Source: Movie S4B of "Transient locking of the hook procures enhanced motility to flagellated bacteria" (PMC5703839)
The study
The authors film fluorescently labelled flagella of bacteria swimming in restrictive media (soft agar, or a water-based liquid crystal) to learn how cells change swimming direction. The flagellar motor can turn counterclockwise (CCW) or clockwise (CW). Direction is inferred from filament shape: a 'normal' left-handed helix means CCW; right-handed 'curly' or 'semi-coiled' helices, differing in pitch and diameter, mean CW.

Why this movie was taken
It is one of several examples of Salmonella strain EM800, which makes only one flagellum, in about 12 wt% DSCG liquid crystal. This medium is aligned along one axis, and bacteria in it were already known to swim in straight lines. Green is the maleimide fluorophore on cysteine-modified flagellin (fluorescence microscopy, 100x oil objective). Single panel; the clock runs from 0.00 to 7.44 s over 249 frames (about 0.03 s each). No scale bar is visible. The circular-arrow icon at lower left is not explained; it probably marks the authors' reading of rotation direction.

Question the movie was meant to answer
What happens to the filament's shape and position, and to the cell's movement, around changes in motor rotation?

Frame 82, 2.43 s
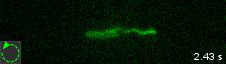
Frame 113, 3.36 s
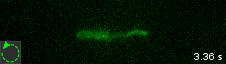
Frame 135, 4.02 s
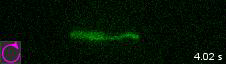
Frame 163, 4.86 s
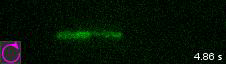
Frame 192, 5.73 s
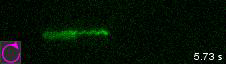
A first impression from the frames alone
The helix converts in two stages: fast straightening, then slow drawing-in, perhaps limited by winding. Frames and notes: the broad bends disappear from the body outward by about 4.11 s, but the filament goes on shortening until about 4.4-4.6 s. The fine ripple is clear only from about 4.4 s, and at 4.23 s the filament looks nearly straight. Inference: going from about two left-handed turns to roughly three to four right-handed ones requires five to six turns of net rewinding. A motor turning about ten times per second supplies only about one turn in 0.1 s but about four in 0.4 s. The slow stage may therefore be the motor winding in the new helix, with a partly wound or nearly straight intermediate; otherwise the free tip must spin rapidly during the fast stage.

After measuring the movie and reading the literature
Tail keeps shortening after its big waves vanish
In one of six motor reversals measured in three bacteria, the tail lost its broad waves within about a third of a second but went on shortening for most of another second, without ever becoming straight; it may have passed through a thin tight coil.

A Salmonella cell with one flagellum swims body-first in liquid crystal. At about 3.7 s its motor reverses, and the left-handed tail must become a tighter right-handed one. The first reader saw fast straightening, then slow drawing-in, perhaps limited by how fast the motor can wind the new helix.

First, the limits. The long lag occurs in 1 of 6 such switches, in three cells. In five others, shortening reached 90% within 0-0.28 s of the waves going. Whether conversion time depends on motor speed or filament length could not be tested.

In S4B the order of events is real. Waves of 6 Hz stall at about frame 125, before the icon changes. The bends vanish from the body outward by about 4.08 s, while the far part hardly turns. Only a third of the shortening is then done; 90% comes 0.78 s later. Length falls as one smooth ramp of about 1.2 s, without a break at 4.1 s.

The tail is not straight in between. Straightening should add about 5 pixels; length never exceeds baseline. Nor is ripple merely blurred: exposure was 2 ms, which overturns my first simulation. At that exposure curly 1 or a uniform half-wound helix would ripple by 0.4-0.6 pixels; a thin curly 2 helix by about 0.12. The gap shows 0.12, just below its noise limit, and curly 1's ripple would have been detected. Curly 2 also has nearly the normal helix's length, curly 1 about 5 pixels less; measured changes are 1.8 pixels in the gap and 5.4 at the end. So I infer a thin, tight coil widening into curly 1. Its pitch was not recovered, the observed 1.8 pixels exceeds the predicted 0.6, and smooth change through other forms, or slow settling of the liquid crystal, remains possible.

Winding may set the first half second: about 5.9 net turns are available by 4.2-4.4 s, when ripple becomes clear. By 4.9 s about twice as many have been supplied, so winding does not explain the tail.

The paper reports proximal-first conversion and names both curly forms. It draws transformations as shorter than 33 ms, which this switch is not, and plots no length or intermediate. Outside it, the nearest paper opened gives conversion within 100 ms in E. coli. What is left is one slow, resolved example of a known change, with an untested path. Imaging at several hundred frames per second in more cells would decide.

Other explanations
1. Winding-limited conversion with a partly wound or nearly straight intermediate (the reader's), 0.2. For: 2.3 left-handed to about 3.6 right-handed turns is about 5.9 net turns, supplied by 4.20-4.39 s at measured or assumed speeds; the far part turns at only about 0-1 Hz in frames 129-140. Against: by 4.9 s the budget is 11-15 turns; no lengthening; a uniform half-wound helix would give 0.42-0.64 px ripple, not 0.12. It may still set the first 0.4-0.6 s. The test needed, motor speed or filament length against conversion time, cannot be run with three cells and aliased speeds.
2. Full curly 1 hidden by fast spin, 0.03. My earlier simulation wrongly assumed 30 ms exposure; Methods give 2 ms, and full curly 1 would show about 0.43 px and be about 5 px shorter.
3. Gradual change through forms the authors do not name, or elastic settling of the liquid crystal around the helix, 0.17. It fits the smooth ramp; untested here.
4. Tilt, focus or bleaching, 0.05. Two estimators agree and length stays flat for 2 s afterwards; 5 of 38 px needs about 30 degrees of tilt.

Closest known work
PMC5703839 (opened): the same movie; reports proximal-first conversion and both curly forms. Left as new: slow shortening in one event, absence of a straight stage, possible thin stage.
PMC7522084 (opened, passages), nearest outside paper: fluorescent E. coli W3110 filaments go from left- to right-handed within 100 ms of a motor switch. Same kind of change; much faster than the S4B shortening, comparable to the faster S4A and S4C lags; no thin stage in those passages.
PMC3605589 (opened, passages): family of helical forms with stepwise twist, including two straight ones; no live kinetics.
PMC11853445 (opened, passages): review; cites Ma, Zhang and Yuan 2022 and Ko et al. 2017 on polymorphic transformation; a search by title did not return the former and I did not open either.
PMC1913336 was unavailable. Searches found no paper measuring slow axial shortening after conversion, but much flagellar literature is outside this collection.

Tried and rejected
- Generality of the slow tail: 0 of 5 other switches.
- Straight intermediate in S4B: no lengthening.
- A rate break in length at 4.1 s: not supported.
- Motion blur hiding curly 1: excluded by the 2 ms exposure; this corrects a check.
- A uniform half-wound helix in the gap: ripple far too small.
- Counter-spin of the far part: about 0-1 Hz only.
- Direct curly 2 pitch: not recovered; test underpowered at 0.1 px.
- Slowing rotation as a marker of unfinished conversion: S4C slows from about 16.5 to 12 Hz after its length has settled.
- Filament width: later focus changes are as large.

